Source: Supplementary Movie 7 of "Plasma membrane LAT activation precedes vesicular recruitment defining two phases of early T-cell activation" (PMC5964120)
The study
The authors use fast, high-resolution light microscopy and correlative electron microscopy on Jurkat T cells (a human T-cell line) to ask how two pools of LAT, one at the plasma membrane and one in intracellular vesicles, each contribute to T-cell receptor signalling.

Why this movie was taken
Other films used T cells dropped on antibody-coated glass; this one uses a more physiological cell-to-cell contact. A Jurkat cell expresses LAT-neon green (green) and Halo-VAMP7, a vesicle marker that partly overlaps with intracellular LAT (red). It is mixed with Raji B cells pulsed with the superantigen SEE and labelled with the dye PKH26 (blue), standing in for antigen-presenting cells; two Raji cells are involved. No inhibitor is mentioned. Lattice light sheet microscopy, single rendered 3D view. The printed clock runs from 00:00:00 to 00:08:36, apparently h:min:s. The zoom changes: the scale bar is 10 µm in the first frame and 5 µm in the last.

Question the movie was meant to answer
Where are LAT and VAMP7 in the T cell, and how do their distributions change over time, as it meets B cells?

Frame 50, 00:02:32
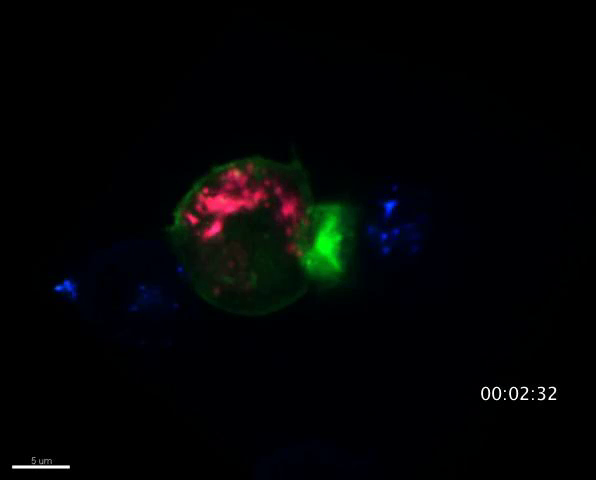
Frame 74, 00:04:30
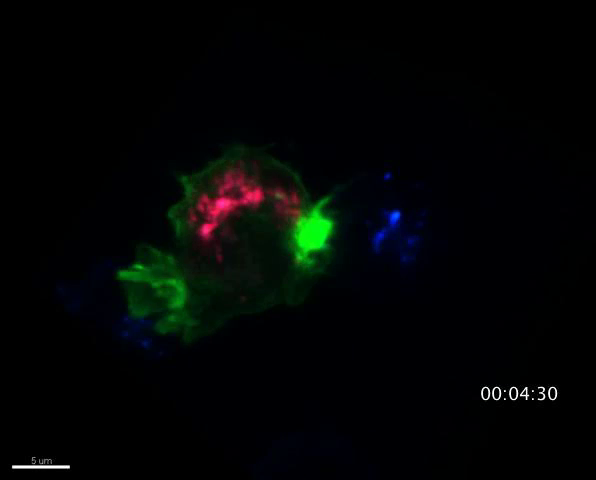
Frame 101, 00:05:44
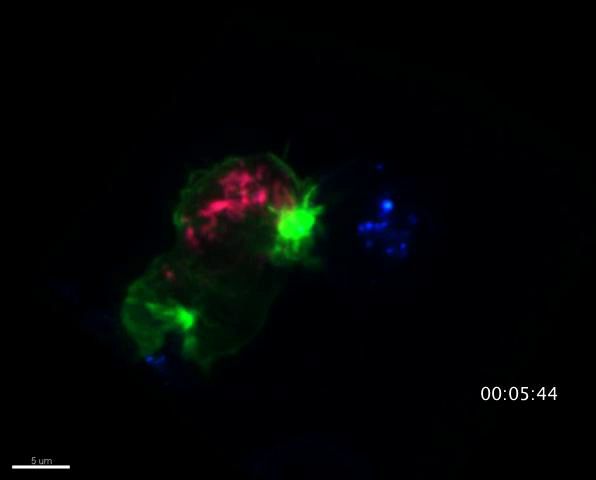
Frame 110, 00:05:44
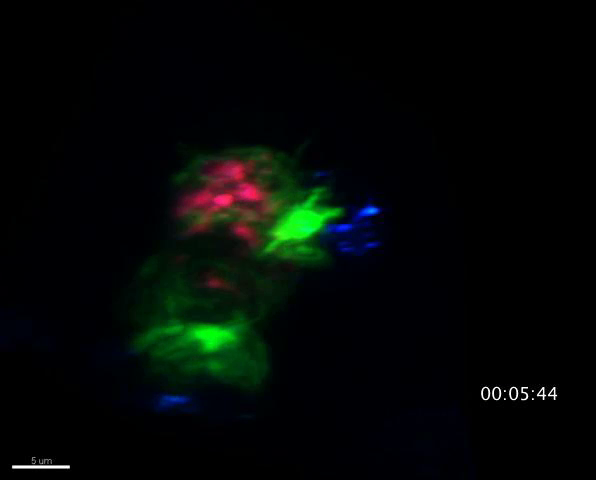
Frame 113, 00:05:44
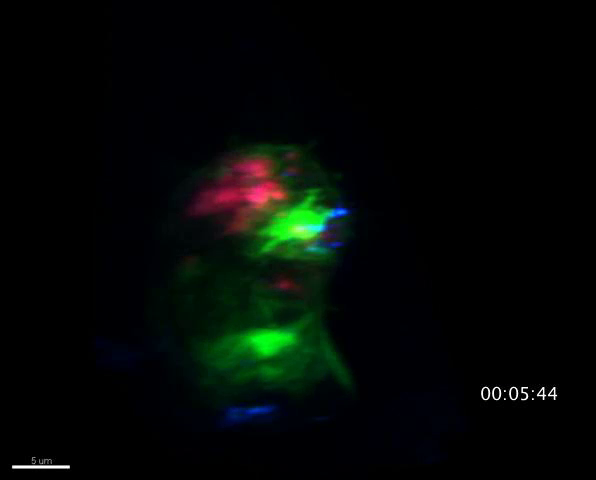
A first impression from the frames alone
The LAT core travels along the T cell toward a nearly stationary vesicle pool. Seen: from about 3:26 to 5:44 the core goes from the T cell's flank to next to the VAMP7 arc. Most of the closing comes from the core while the bulk VAMP7 shifts little. Established: synapse polarisation is usually described as centrosome and vesicles moving to the contact. Inference: the T cell may roll or flow its cortex so the contact comes to its organelles, at least at first. Cell lengthening toward the first Raji could drag the geometry in the same way.

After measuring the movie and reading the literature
First T-cell contact retracts toward its waiting vesicles
In one T cell, seen from one direction, the bright signalling patch at its first B-cell contact is drawn about 3 micrometres inward towards a nearly still vesicle pool, starting as the cell spreads on a second B cell, and only later do the vesicles move towards the patch.

What cannot be tested comes first. There is one cell, no nucleus or centrosome marker, no depth at the starting time and no comparable cell with a single target. The claim is therefore about one conjugate, in one projection.

T cells are usually described as bringing their centrosome and vesicles to the contact. Here, between 3:26 and 5:39, the distance between the LAT core at the first B cell and the VAMP7 centroid falls from 8.5 to 5.6 um. The core supplies 3.0 um and VAMP7 none. With five ways of masking the red channel, the core still gives about 86% or more. The T cell's upper and left outline hardly moves: four of six rays change by 0.13 um or less, two by 0.8-0.9 um. After 5:44 the roles swap, with VAMP7 moving 1.4 um and the core staying. The clock is frozen from frame 89, so the last dozen frames of the reader's window carry no data.

The core does not clearly travel along the cell. It sinks inward: a wide LAT skirt collapses to a spiky core within the body's outline. Some VAMP7 was already within 2 um of it at the start.

Several measurements weaken the story. The rotation at 5:44 reveals about 3.9 um of hidden depth, so the 3D closing is unknown. In the paper's Fig. 3d, from another angle, the vesicle cap seems to swing toward the contact; its frame is not stated, but it keeps out-of-plane rotation alive. The B cell's dye follows only partly, core-to-dye distance rising from 6.7 to 7.5 um. None of the two other movies opened shows a core-led approach.

The best reading is retraction of a protrusion that had pushed onto the B cell. The nearest paper I opened, PMC3091878, reports T cells pushing an anti-CD3 bead and then pulling it in at about 180 s. Here the closing starts at 226 s on the movie clock. That the T cell actively pulls is inference.

The second contact is the main rival: its spreading starts at 222 s by fit, and the cell then lengthens toward it. One coincidence cannot tell trigger from chance.

The source paper shows this cell in Fig. 3d and says MTOC and vesicles reoriented by t231. I found no statement that the contact made the next stretch of closing. What remains new is small: in one conjugate, a contact-led step precedes the vesicle-led step. Centrosome-led polarisation is not challenged.

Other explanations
(a) Shape change caused by the second contact. About 20% as main cause, about 50% as contributor (it is compatible with retraction). For: onsets 222 s and 226 s coincide and the cell lengthens toward the second B cell. Against: one coincidence, no one-target control.
(b) Out-of-plane rolling or rotation of the cell or vesicle pool, with foreshortening. About 15%. For: 3.9 um hidden depth, tilting arc in Fig. 3d. Against: only about 3 degrees in-plane rotation with 2.6 um core residual, outline nearly fixed, though a rotating round cell would keep its outline.
(c) Microtubule/dynein pulling of the synaptic membrane toward the centrosome. About 5%. For: direction. Against: no centrosome label; the paper that would bear on it, Yi 2013 (PMC3760611), was not openable, so it is only a lead.
(d) Tangential cortical flow. About 5%. Against: mainly inward motion; no cortical landmarks near the core.
(e) Camera or threshold artefact. Very unlikely: imaging-volume left edge at y=300 stays at 62-72 px; three LAT thresholds and five red masks agree.

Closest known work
PMC3091878 (opened), nearest: T cells push an anti-CD3 bead, then retract and pull it at 182 +/- 15 s, pulling in 73% and engulfing in 86% of N = 22. Same: inward retraction of an activating contact on this time scale. Differs: bead, no LAT or vesicles, one target. Left as new: in one Jurkat-Raji conjugate, contact-led closing precedes vesicle-led closing and starts with a second contact.
PMC4448150 (passages): killer T cells, receptor clustering first, centrosome and vesicles arriving by about 6 min. Same: late vesicles. Differs: the centrosome is the mover.
PMC8873515 (passages), PMC5992405 (reference match only): polarisation reviews; no contact-led approach in passages seen.
PMC3760611 (Yi 2013): not openable, cited; I recall inward deformation of the synapse, untested, and it would reduce the novelty further.
PMC5964120: source, opened.

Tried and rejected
Frames 90-101 as data: frozen clock. Bias from red hidden under the bright core: retested without the green mask, same result. LAT threshold: no effect, though the core saturates (about 500 px). In-plane rolling: about 3 degrees; out-of-plane rolling not rejected. Circle fits: radius jumps 5.3-7.0 um between frames 61 and 89 with errors to 6.2 px, used only qualitatively; replaced by fixed-ray outline. Nucleus tracking: void not well defined here. Third, lower Raji as a fixed mark: too faint. Measuring Fig. 3d for absolute motion: panels may be re-centred, read by eye only. Searches for two-target synapses and synapse invagination: no direct match in titles and abstracts; PMC4312978 gave no match.

